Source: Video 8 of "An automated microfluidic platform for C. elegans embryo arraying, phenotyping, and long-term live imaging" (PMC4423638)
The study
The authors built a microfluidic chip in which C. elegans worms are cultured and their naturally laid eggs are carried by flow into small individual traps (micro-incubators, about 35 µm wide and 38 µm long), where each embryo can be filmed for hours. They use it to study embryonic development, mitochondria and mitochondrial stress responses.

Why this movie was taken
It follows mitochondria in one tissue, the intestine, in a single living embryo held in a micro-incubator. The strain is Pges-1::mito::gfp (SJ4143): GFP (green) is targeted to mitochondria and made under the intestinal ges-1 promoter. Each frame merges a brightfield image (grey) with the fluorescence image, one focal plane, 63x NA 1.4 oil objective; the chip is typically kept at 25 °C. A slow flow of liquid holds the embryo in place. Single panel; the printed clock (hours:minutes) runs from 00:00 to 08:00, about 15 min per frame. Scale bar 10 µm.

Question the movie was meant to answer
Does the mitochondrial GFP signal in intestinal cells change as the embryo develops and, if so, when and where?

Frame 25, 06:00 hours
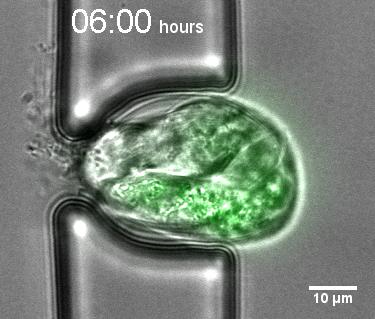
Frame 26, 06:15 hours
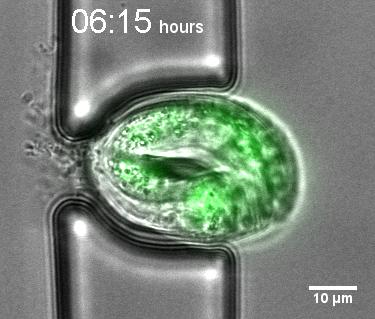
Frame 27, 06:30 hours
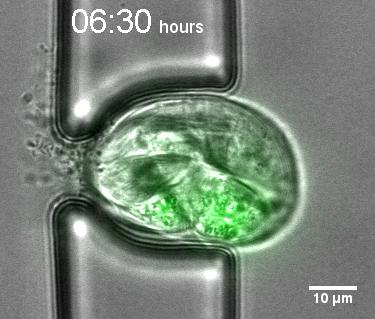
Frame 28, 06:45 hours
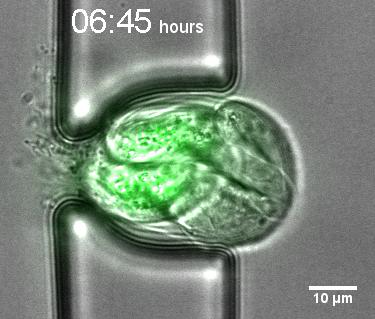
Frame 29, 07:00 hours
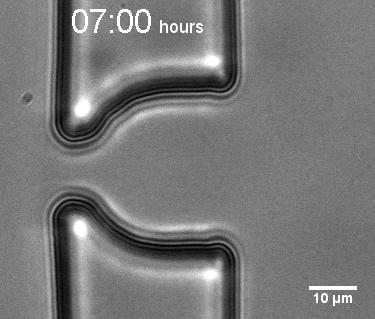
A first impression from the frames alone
Late rise in gut mito-GFP just before departure. Seen: the notes' sums stay within about 7% of their mean to 06:00, then rise to about +19%, +23% and +46% at 06:15, 06:30 and 06:45. The gut occupies a different place in each of these frames: several stretches, one flank, then the narrow end. Inference: gut cells begin a pre-hatching phase of more reporter synthesis and import or more mitochondria, perhaps preparing the gut to feed. Alternatives are gut-granule autofluorescence, more gut in focus, and refractile brightfield contrast leaking into sums taken from a merged image. Three points in one embryo cannot decide.

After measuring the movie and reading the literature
Gut mitochondrial glow rises just before hatching
In the one worm embryo filmed here, the green label on gut mitochondria stays level for about six hours and is nearly half brighter in the last picture before hatching, a rise the authors themselves plotted as an average of 14 embryos.

Nothing here can say why the gut brightens: unlabelled siblings, a non-mitochondrial gut reporter and an independent mitochondrial marker are all missing. What can be tested is whether it brightens, and in this one embryo it does. Summed green light stays within a few percent of its mean for six hours (CV 3.3%), then stands at 1.19, 1.22 and 1.45 times that mean at 06:15, 06:30 and 06:45. Against the twitching stage alone, when the gut moves most, the three points are 4.6, 5.5 and 11.6 standard deviations high, with no earlier drift.

The three points are not equally secure. Inside the embryo outline, 06:30 is only 2.0 standard deviations high, and a higher display floor brings it to 1.1. Correcting for focus-related features leaves 06:15 only 1.3 prediction errors high on the twitching-stage baseline, and its step is barely larger than one earlier step. Only 06:45 passes every check. The gain is mainly lit area and haze, with little change in peak brightness. Brightfield leak is excluded: empty frames contain no green excess, and bright refractile pixels carry less of it than dark ones. Saturation hides some signal in the last frame.

No other movie shows this reporter. Muscle mitochondrial GFP and two stressed hsp-6 embryos rise far more; the wild-type hsp-6 embryo is weak and erratic, ending near its maximum. In the paper's 17 such embryos the signal is flat until a small significant rise, to about 1.2-fold, at the last point. That limits a contribution from gut autofluorescence but does not exclude one.

The source paper already reports the finding. Figure 4m averages 14 embryos of this strain: flat until about 90 minutes before hatching, then up to about 1.49-fold, last three points significant. My whole-field curve ends at 1.48 relative to the first frame (r = 0.92 with the eyeballed points), though the embryo-interior mean, nearer the authors' method, ends at 1.25. Figure 4j appears to show these same frames, so the agreement is not an independent repeat. The text calls the rise late mitochondrial biogenesis and speculates that it equips the larva for its first steps, close to the first reader's inference.

A reporter made by the ges-1 promoter mixes promoter output, protein stability and import, so 1.5-fold more light need not mean more mitochondria. I hold the rise real at 0.85, resting mostly on the published 14 embryos; its cause is untested and its novelty nil.

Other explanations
1. Focus or posture of a moving gut: main cause 0.08; it does shape frames 26 and 27. For: focus correction makes frame 26 ordinary on one baseline, interior-only makes frame 27 weak; Methods admit modulation by twitching. Against: frame 28 survives all checks; the published average of 14.
2. Gut-granule autofluorescence: main cause 0.07. For: overlaps GFP in adults (PMC11708769, abstract); wild-type hsp-6::gfp embryos also rise significantly at 0 min, to about 1.2x, n = 17 (Fig. 5d). Against: that rise is smaller and confined to the last point. It has its own reporter and brightness, so it cannot exclude this rival.
3. Brightfield leak: below 0.02.
4. Changed exposure or scaling: 0.02; Fig. 4h-j gives 50 ms and maximum 3500 for every block.

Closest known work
PMC4423638 (source, opened): same strain, time, size and biological reading, n = 14. Difference: the average starts rising about -75 min, whereas this embryo is clearly up only from -30 min. Nothing is left as new except the caveat that the reporter does not measure mitochondrial number. It cites an mtDNA study (its ref. 26, not opened) with constant copy number from late embryo to L3. PMC9536838 (passages read): mtDNA in whole early embryos and primordial germ cells, which fall in late embryos; different tissue. PMC6917781 (passages read): inherited mitochondrial stress on a chip; no match seen. PMC11708769 (abstract only): adult gut autofluorescence.

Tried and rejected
Brightfield leak: rejected. Clipping as source: rejected, it lowers the sum. Display floor, interior-only and focus-proxy checks: weaken frame 27 or frame 26, not frame 28. A bright chip-corner control mostly returned no pixels and carries no weight. Literature searches returned no independent count of gut mitochondria in late embryos.

